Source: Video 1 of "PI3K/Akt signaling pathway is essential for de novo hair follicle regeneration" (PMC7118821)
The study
The authors combine cultured epidermal stem cells (Epi-SCs) and skin-derived precursors (SKPs, from the dermis), both from newborn C57BL/6 mice, and study how the two cell types interact in culture and after grafting into skin wounds of nude mice.

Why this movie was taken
It follows the two cell types live in culture, without a host animal. Epi-SCs carry tdTomato (red); SKPs carry EGFP (green). Single cells (1 million Epi-SCs and 2 million SKPs) were mixed evenly in Matrigel to form a 3D sphere and kept at 37 °C and 5% CO2 under a confocal microscope, with one image every 20 min; the text gives 24 h of recording, the methods 36 h. The file is an edited presentation: it opens with a labelled slide showing Epi-SCs alone (top left), SKPs alone (bottom left) and the mixture in Matrigel (right). The last frame is a small, tilted image with a white line drawn on it, whose meaning is not stated. Overall scale is not given.

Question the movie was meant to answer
How do the two cell types move and where are they located over time after being mixed?

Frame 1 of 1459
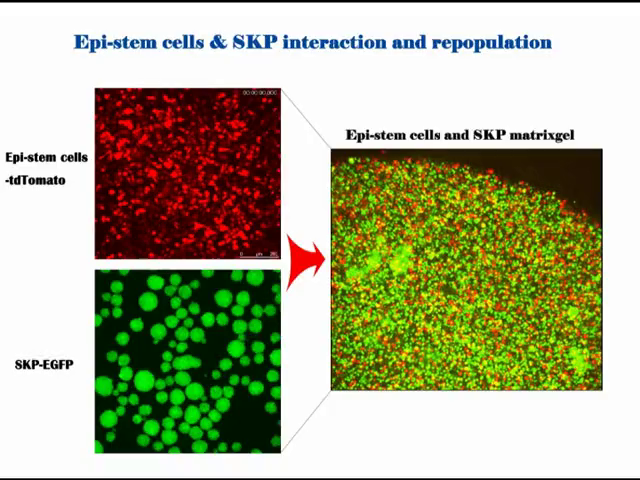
The system is a dissociated skin rebuilt from its two main partners. Epi-SCs, marked by tdTomato, come from the epidermis. SKPs, marked by EGFP, are dermal precursors. In skin, epithelium and mesenchyme stay in separate compartments across a basement membrane while exchanging signals such as Wnt, BMP and FGF that drive hair follicle formation. Mixing single cells in Matrigel, a laminin- and collagen IV-rich gel, removes that architecture and asks whether the cells can restore it by moving, adhering selectively and sorting. In other systems, epithelial cells cohere through E-cadherin and separate from mesenchymal cells; nothing here shows that yet.

The opening slide shows the starting materials. Epi-SCs alone lie as scattered single cells and small irregular clumps. SKPs alone form smooth, round bodies of varied size, some touching or apparently merged, probably the floating multicellular spheres in which SKPs are usually grown.

In the mixture, both cell types are packed as small, rounded units right up to the gel's curved edge, with no epithelial or dermal domain, so the tissue is essentially unsorted. A few dense EGFP patches interrupt this, perhaps incompletely dissociated spheres or early SKP aggregates. Where both labels coincide, cells probably overlap in depth rather than having fused.

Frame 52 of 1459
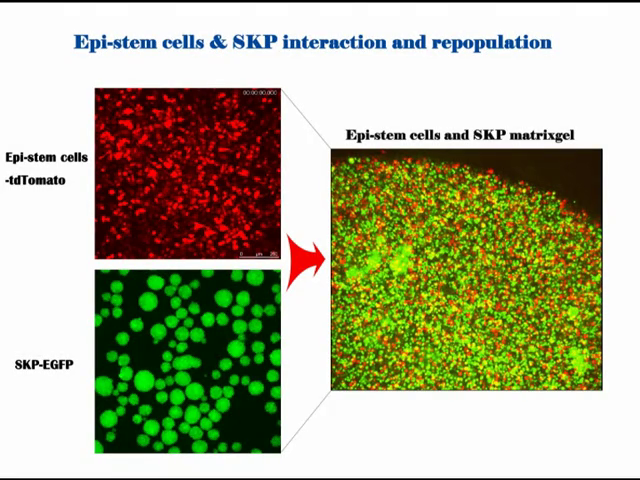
The Epi-SCs and SKPs have not visibly moved, divided or regrouped. Every cell, the dense EGFP patches and the gel's curved edge keep their places, and the clock on the Epi-SC panel still reads zero. The opening slide is evidently being held as a still, so this interval probably covers no culture time. It cannot tell us whether the cells are motile, or whether Matrigel is restraining them.

The mixture therefore remains the baseline for judging what follows. Epi-SCs and SKPs are intermingled throughout, including at the gel's edge, so any later tdTomato-rich or EGFP-rich domain would have to arise by migration, selective adhesion, or unequal proliferation or survival. The EGFP patches present from the start need caution, because SKP clusters seen later could have grown from them rather than assembled from dispersed single cells.

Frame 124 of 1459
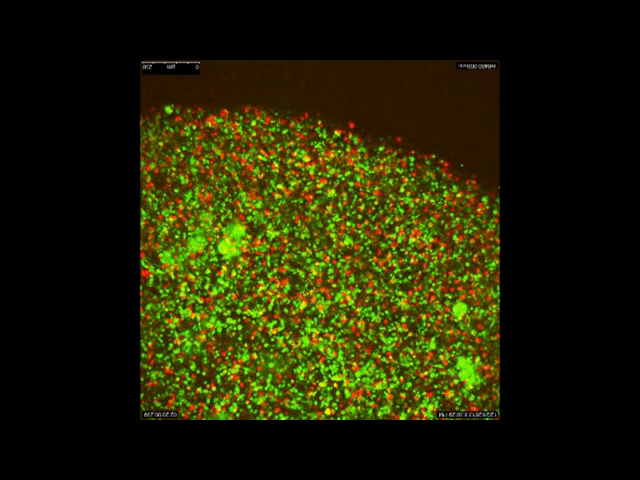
The SKPs and Epi-SCs are still dispersed and intermixed, without separate epithelial and dermal domains. This is the same mixture as on the slide, now in the recording itself. Its inverted clock seems to read about 2 h 20 min, though I cannot be sure of the digits. The large EGFP patches keep their relative positions and one now looks compact and round, which favours undissociated or rapidly re-adhered SKP spheres over clusters recruited from across the gel.

Between these patches, darker gaps separate the cells and fewer spots carry both labels. SKPs and Epi-SCs may be making their first short-range contacts and drawing into small clumps, but dimmer display or a different optical depth would look the same, so I would not call it sorting. Individual Epi-SCs mark much of the gel's rim, as some did on the slide. That is not yet evidence of outward migration, which requires following cells through successive time points.

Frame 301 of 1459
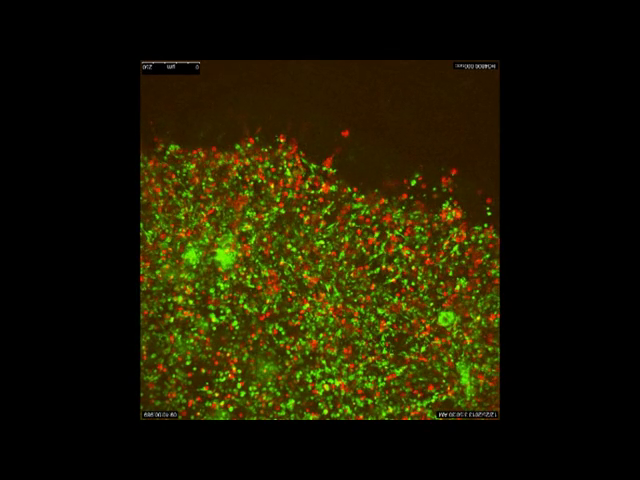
The mixture is contracting, most likely because SKPs are pulling on the Matrigel and on each other. The clock now reads about 9 h 40 min, so some 7 h have passed. The rim has withdrawn by roughly 150 µm and become ragged, while most of the deepest cells moved inward by less than 15 µm. That gradient argues against simple stage drift, though gel softening or settling could contribute. In a collagen-based matrix, SKPs alone caused contraction much as dermal fibroblasts did, and cell-free matrix did not shrink [PMC8068101].

Many SKPs have changed from rounded to spindle-shaped, a change evident midway through the interval. This fits mesenchymal cells attaching to matrix and generating actomyosin tension. The compact sphere, still about 70 µm wide, now has a dim centre, which may be remodelling or a different optical section.

Epi-SCs stay mostly rounded, with a few small tdTomato-rich clumps forming. They are also becoming more prevalent at the rim, dominating about 71% of the labelled area in the outermost 80 µm, from about 61%, though this is not yet a separate layer. One Epi-SC now stranded outside moved only about 45 µm while the rim beside it retreated some 180 µm. Position beyond the edge is therefore not proof of outward migration.

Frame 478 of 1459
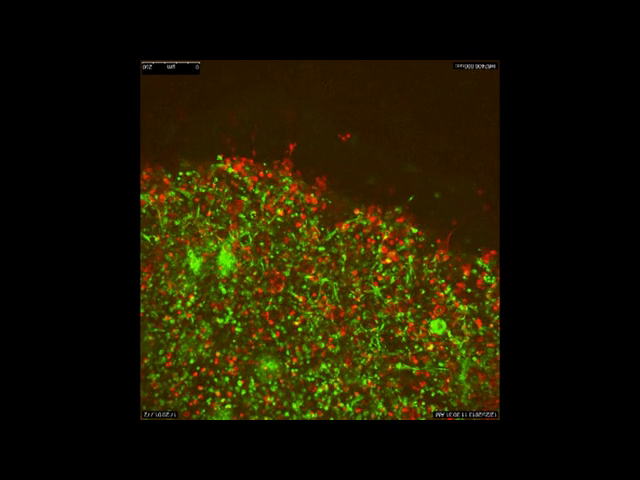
The two cell types are starting to segregate. SKPs are lengthening into a branching meshwork, while Epi-SCs gather into clusters and along the rim. By about 17 h 20 min, many SKPs in the outer and middle gel form long, apparently linked processes, whereas those farther in stay mostly rounded, perhaps because nutrients or gel tension differ there.

A loose Epi-SC group in mid-gel rounded up early in the interval, and a smaller ring-like one later appeared beside the compact SKP sphere. A larger dim-centred Epi-SC body holding a small EGFP spot also became outlined near the big SKP patches. Cadherin adhesion probably holds these together. Their dim centres could be unlabelled cells, a cavity or just the optical section. The sphere's own dim centre filled in over an hour or two while its width stayed near 70 µm; a shift of optical section across a hollow or weakly labelled core would do this as well as real filling.

The rim retreats another 75-190 µm, more than the sphere shifts inward, so contraction continues. Epi-SCs now dominate about 81% of the labelled area in the outermost 80 µm. Epi-SC coverage there rises while SKP coverage falls slightly, so SKP loss alone cannot explain it; crowding of Epi-SCs as the rim withdraws could, without outward migration.

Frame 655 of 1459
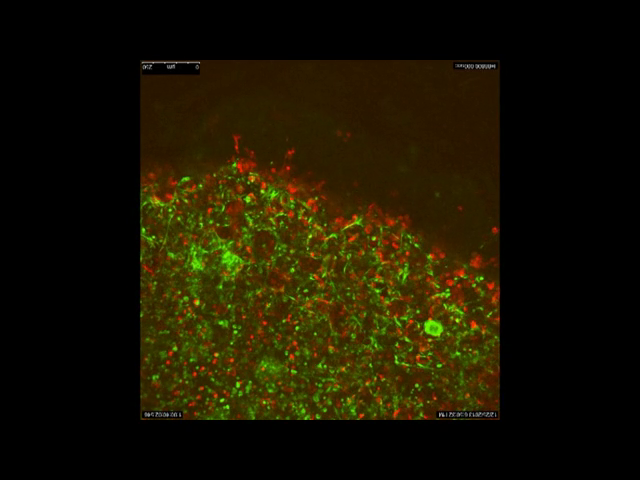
The Epi-SCs are consolidating into rounder, more epithelial-looking aggregates while SKPs spread between them, so local sorting continues without one continuous epithelial layer. By about 24 h 40 min, several smooth, dim, round tdTomato bodies lie in the outer and middle gel. The dark-centred one near the large SKP patches, already outlined at the start, sharpened by mid-interval around its small EGFP spot. Cadherin-based compaction would explain the smooth outlines, but a lumen is unproven. The ring of Epi-SCs below the rim was clearest mid-interval and has since blurred, so some groupings are transient or leave focus.

SKP processes now thread around these bodies, and the two large SKP patches have loosened into strands, probably as cells spread out of them. The compact sphere stays intact.

Contraction has almost stopped, with the rim retreating only a few tens of micrometres at most, and Epi-SCs still dominate it. One slender Epi-SC strand appeared outside within about 1 h, reaching some 60 µm farther out, and then held still. Its tip lies about where the rim stood several hours into culture, and a neighbouring strand drew back at the same time, so a cell left tethered outside, or moving into focus, is as likely as active extension. Deeper cells remain mostly rounded and have dimmed, through bleaching, focus or cell loss.

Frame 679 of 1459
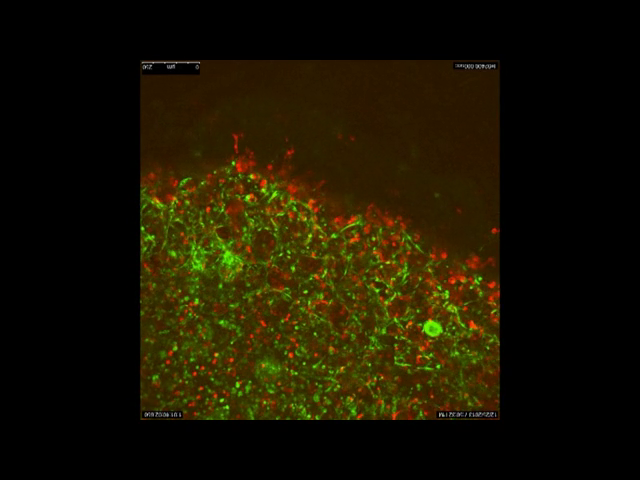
Over this hour (the clock now reads about 25 h 40 min), the Epi-SC aggregates and SKP meshwork mostly hold their positions, with only local remodelling. At least one more dim tdTomato body, between mid-gel and the compact SKP sphere, gains a rounder outline, and the older bodies persist. This persistence makes them more likely to be real cohesive aggregates than passing optical sections, although their adhesion molecules and any lumen remain unseen.

A few SKP processes in the outer gel look more continuous and border several of these bodies. The spindle-shaped SKP just beneath the rim was already elongated hours earlier and merely shifts its shape, so SKPs are still active there without a clear net increase in spreading. Traction along such processes could help compact the Epi-SCs, but SKPs may simply be occupying the space left between them.

The rim barely retreats, so contraction is now slow or balanced by the gel's resistance. The slender Epi-SC projection does not lengthen, giving no support for outward migration. Deeper cells stay mostly rounded.

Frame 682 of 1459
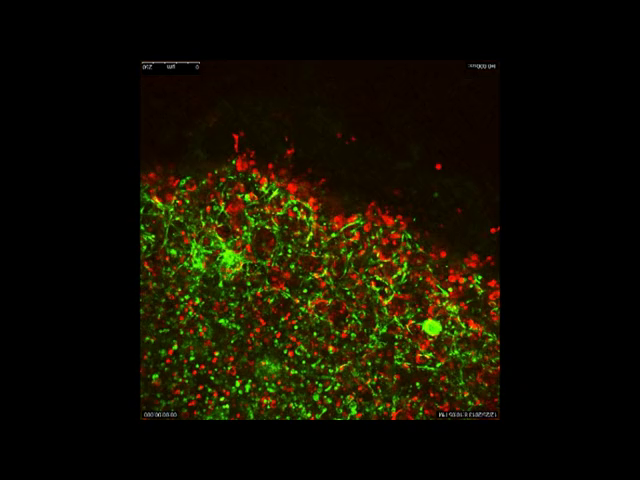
The Epi-SCs and SKPs have barely reorganised. The elapsed counter has restarted at zero, but the inverted wall clock seems to advance only from about 7:50 to 8:10 PM, so this looks like the same culture at the start of a new acquisition, one imaging interval later. The gel rim, slender Epi-SC projection, large SKP patches and compact sphere all keep their places. The sudden brightening of both labels over a darker background therefore reflects new imaging settings, not new expression or proliferation.

Many deep, rounded Epi-SCs and SKPs are clearly visible again, so the earlier dimming was mostly optical, and widespread cell loss is now unlikely. The dim-centred Epi-SC body near the SKP patches persists with SKP processes around it, supporting a real local arrangement; some other bodies are less distinct, so focus may matter. A rounded Epi-SC newly visible outside the gel probably drifted into view; its abrupt appearance does not show active migration.

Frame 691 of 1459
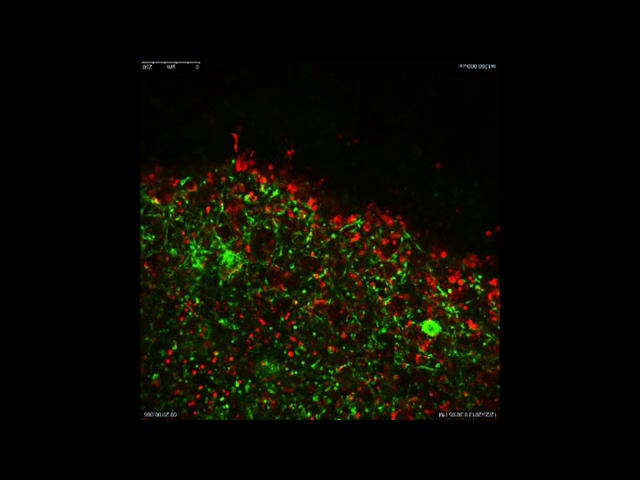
The Epi-SC and SKP arrangement is essentially stable over this 20 min step. The rim, the slender Epi-SC projection, the loosened SKP patches and most deep rounded cells keep their places, so contraction and sorting are too slow to register here. Both labels and the background dim together, even in the Epi-SC outside the gel, which points to bleaching, a focus shift or settings rather than cell death or lost expression. Apparent breaks in the SKP meshwork, such as the fading arc beneath the rim, are therefore not evidence of retraction.

The dim-centred Epi-SC body near the SKP patches keeps its outline and neighbouring SKP processes while its interior darkens a little more than its surroundings, so the arrangement persists but a lumen remains unproven. With less saturated signal, the compact SKP sphere is almost uniform, its centre only about 5% dimmer than its shell. That is far weaker than the dim centre seen hours earlier, and gives no real evidence of a cavity at this time.

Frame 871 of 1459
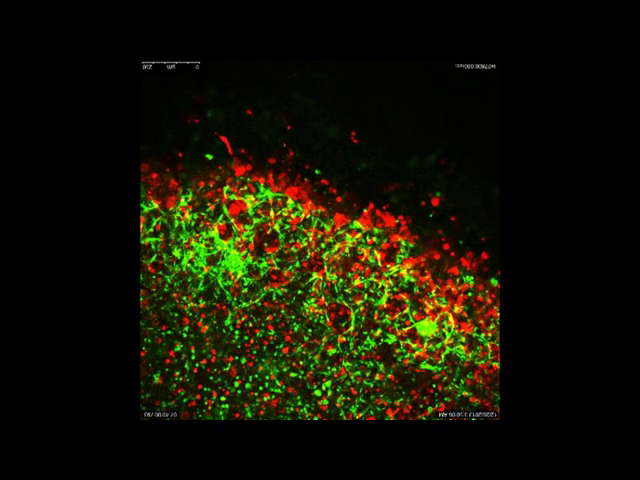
The SKPs are building a denser network around rounded Epi-SC aggregates, so local sorting resumes over about 7 h 20 min (the wall clock reads about 3:50 AM). The mid-gel aggregate gains a clearer, dark-centred outline, and a long SKP process comes to curve along its flank. The body near the SKP patches is similarly bordered. Epi-SCs probably cohere through cadherins while SKPs spread over their surfaces or the matrix, an early epithelial-mesenchymal arrangement, though no follicle is evident.

The large SKP patches spread into a joined meshwork, and the compact sphere becomes angular, with processes at its margin. These could be neighbouring SKPs attaching as well as its own cells spreading. Both labels brightened together within the first two hours, so brightness alone is not growth, and saturation may hide the sphere's centre.

The rim hardly moves, so contraction has nearly stalled. Even so its outermost 80 µm becomes almost purely Epi-SC, with SKP signal falling to a few percent of that band, so SKPs now lie mainly beneath the Epi-SCs. The slender Epi-SC projection tilts without shortening, as a tethered strand might, and gives no sign of continued outward extension. Deep cells remain mostly rounded, leaving the network largely confined to the outer gel.

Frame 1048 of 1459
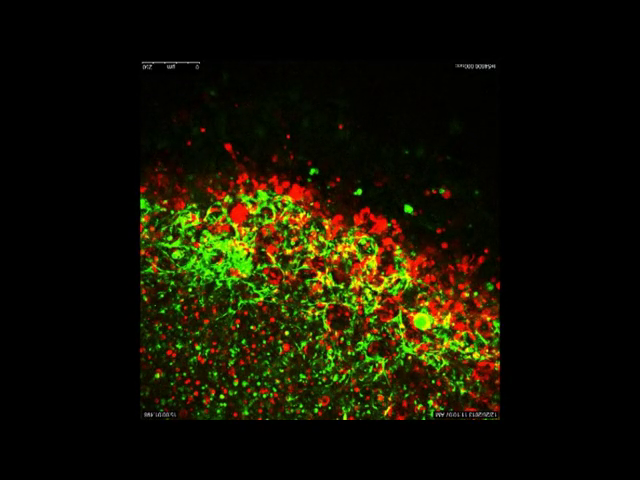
The SKPs are drawing their network into tighter bundles and loops around Epi-SC groups, so local remodelling continues over another 7 h 20 min (about 11:10 AM). SKP strands thicken gradually in the outer gel, and a small ring forms beneath the rim. More signal there carries both labels, probably from closer packing or overlap in depth, not a change of identity.

The solid Epi-SC body beneath the rim becomes rounder and brighter, consistent with compaction. The mid-gel aggregate keeps its SKP border, but the one near the large SKP patches loses its outline, so not every aggregate is stable. The compact SKP sphere loses its angles within about 1 h and stays smooth and round, so its cells did not disperse.

The rim withdraws by about 30 µm along part of its length, suggesting weak residual contraction, and stays dominated by Epi-SCs. The tip of the Epi-SC projection draws back by a similar distance and ends as a rounded cell on a thin tail, which fits a strand tied to the retreating tissue. Rounded SKP clumps appear outside the gel, probably shed or drifting. Some deeper SKPs are now branching, although many deep cells remain rounded.

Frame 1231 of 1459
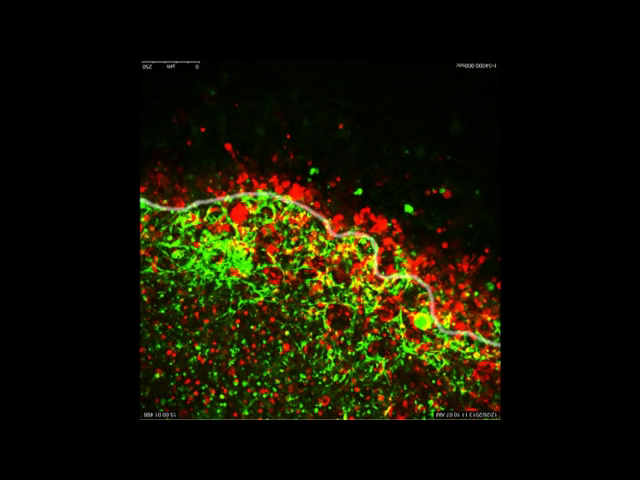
The Epi-SCs and SKPs barely change. One further image, 20 min later (11:30 AM), passes briefly, and the recording then returns to the 11:10 AM time point and holds it, so every aggregate, SKP process and deep rounded cell keeps its place and almost no culture time is shown.

A line that switches on and off, probably drawn by the authors, separates an outer zone rich in Epi-SCs from the SKP network beneath. Epi-SCs dominate about 86% of the labelled area outside it, against about half just inside. The separation is partial: only about 30% of the Epi-SC-labelled area in view lies outside the line, while the solid Epi-SC body, the mid-gel aggregate and many deep single Epi-SCs lie inside, and some SKPs lie outside.

Stronger cohesion among Epi-SCs, with contractile SKPs drawing inward, could produce this epidermis-over-dermis-like order. Epi-SCs left behind as the gel withdrew, or SKPs lost from the rim, could also explain it. The line cannot choose between these, and it is neither a visible basement membrane nor proof of outward migration.

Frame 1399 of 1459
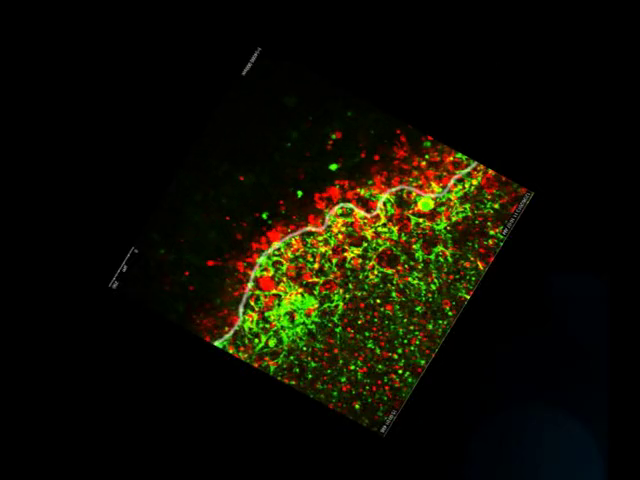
The Epi-SCs and SKPs do not change: the same 11:10 AM time point is held, then turned and shrunk, so the cells' apparent shift is not tissue movement. The line briefly disappears over identical cells, confirming that it is drawn on, and the authors then name the outer side "Epidermal" and the inner side "Dermal". They read the outcome as regional sorting into skin-like compartments.

Without the line, the border is a gradient. Epi-SCs dominate a broken rim, mostly some 60-190 µm deep by the scale bar, but SKP processes reach among them and Epi-SC bodies remain beneath. These names reflect position and cell origin; no stratification, basement membrane or follicle is visible.

The branched SKP network fades about 400-500 µm below the rim, beyond which most cells stay rounded. Poorer oxygen and nutrient supply could limit spreading and sorting there, though optical depth or local gel tension could contribute.

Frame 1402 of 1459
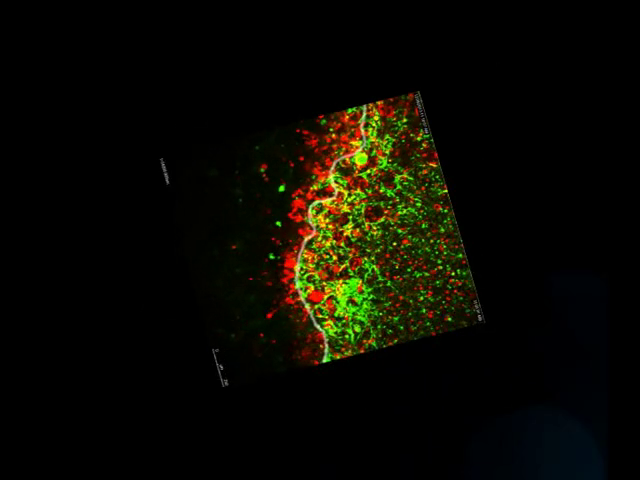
The Epi-SCs and SKPs do not move or reorganise here. The same held time point is simply turned further, and the rim Epi-SCs, the solid Epi-SC body, the dark-centred mid-gel aggregate, the compact SKP sphere and the SKP meshwork all keep their places relative to one another and to the drawn line. The turn therefore says nothing about migration or contraction.

The held image does show how incomplete the sorting is. The line winds closely around local groups, keeping the compact SKP sphere and the solid Epi-SC body on the dermal side, while Epi-SCs fill the outer side as separate clumps rather than a continuous sheet. Those undulations follow the authors' tracing, so they should not be read as hair placodes or epithelial downgrowths. Cell-type-specific adhesion and SKP tension remain the likeliest drivers of this partial order, but neither was measured.

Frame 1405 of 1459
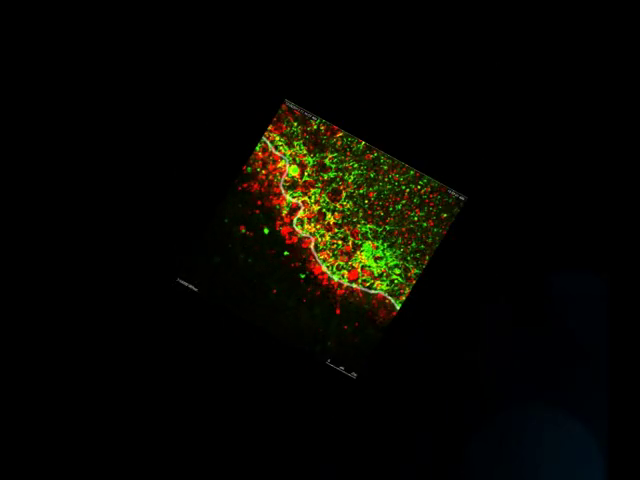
The Epi-SCs and SKPs do not change. This is still the held time point, turned further, and the compact SKP sphere, the solid Epi-SC body, the dark-centred aggregate and the Epi-SC on its thin tail all keep their places relative to one another and to the drawn line. No migration, contraction or further sorting can be read from the turn.

The Epi-SC bodies left on the dermal side show that sorting was still partial when imaging ended. In other work, dissociated newborn mouse skin cells first form epidermal aggregates, which become cysts wrapped by dermal cells and then coalesce into a planar layer [PMC10667216]. The wrapping depends on dermal contractile force and is reduced by blocking myosin II [PMC10240816]. The dark-centred body, edged by SKP processes, could be an early cyst of that kind, but no lumen or polarity marker is shown. No fusion of such bodies with the Epi-SC-rich rim was evident, which leaves open whether the rim formed that way.

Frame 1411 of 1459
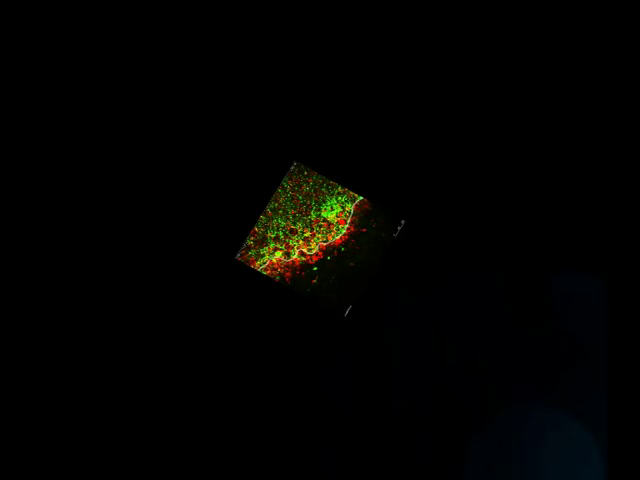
The Epi-SCs and SKPs do not change. The same time point is still being held while the image turns and shrinks, and the scale bar shrinks with it, so the tissue is not contracting. The compact SKP sphere, the solid Epi-SC body, the dark-centred aggregate and the SKP clumps outside the rim keep their positions relative to one another and to the drawn line.

How the Epi-SC-rich rim formed stays open. Images 20 min apart, apparently from one optical plane, could miss mergers of aggregates above or below it, so fusion, selective adhesion and Epi-SCs being left behind by the retreating gel all remain possible. The rim's growing Epi-SC dominance during the hours of strongest retreat makes a link to contraction plausible without proving it. The movie also does not follow either cell type alone in Matrigel, so it cannot show whether Epi-SCs need SKP traction or signals to take up this outer position.

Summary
Epi-SCs and SKPs, intermingled in Matrigel, partly restored an outer epithelial and inner mesenchymal arrangement. The wall clocks imply about 41 h of culture. At about 2 h 20 min the cells were still intermixed. By 9 h 40 min SKPs were becoming spindle-shaped and the rim had retreated about 150 µm, probably because SKPs pulled on the matrix through actomyosin; SKPs contract collagen-based matrix in other work [PMC8068101]. It retreated another 75-190 µm by 17 h 20 min, then almost stopped. Meanwhile Epi-SC dominance of the outermost 80 µm rose from about 61% to 81% of labelled area, later exceeding 90% as SKP signal fell away there. By 17-25 h SKPs formed a branching meshwork while Epi-SCs gathered into rounded aggregates, probably held by cadherins. Acquisition restarted at about 26 h with different brightness, which does not indicate changed expression. Over the next 15 h the SKP network thickened, two large SKP patches joined it, some Epi-SC bodies persisted or became compact, and others lost their outline. The end state was an Epi-SC-rich rim over an SKP-rich zone, with mostly rounded, mixed cells deeper. No stratification, basement membrane or follicle was visible.

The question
The movie answers this partly. It shows location well: both types are mixed at the start (frames 1 and 124), and Epi-SCs dominate the rim above an SKP network at the end (frames 1048 and 1231). Frames 301, 478, 655 and 871 show the intermediate steps. Sorting is incomplete: only about 30% of the Epi-SC-labelled area in view lies outside the line, which the authors drew, and some SKPs lie outside it too. How the cells moved is much less clear. With 20 min intervals, apparently one optical plane and no labelled nuclei to follow, active Epi-SC migration cannot be separated from gel retreat, SKP withdrawal, selective loss or drift. Neither type was followed alone in Matrigel.

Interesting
First, the rim retreated some 180 µm past one Epi-SC that moved only about 45 µm, and most rim enrichment built up during the strongest retreat. SKP contraction could enrich Epi-SCs outside without their migrating. I am confident of the retreat, much less of the mechanism. Inhibit myosin with blebbistatin, track nuclei against embedded beads, and include gels of each cell type alone.

Second, some dark-centred Epi-SC bodies kept SKP processes along their borders for hours. They could be early epidermal cysts, which in newborn mouse skin cultures become wrapped by contractile dermal cells [PMC10240816], or aggregates with unlabelled or out-of-focus cores. The bodies are fairly certain; a lumen is not. Take z-stacks stained for E-cadherin, aPKC, laminin-332 and keratins, and block E-cadherin.

Third, SKP branching was strongest within about 400-500 µm of the rim, while deeper cells mostly stayed rounded. Oxygen, nutrients or matrix tension may limit spreading and sorting. The pattern is moderately certain, since imaging depth may contribute; the cause is a guess. Vary gel thickness, cell density and oxygen, and measure hypoxia, viability and stiffness at matched depths.

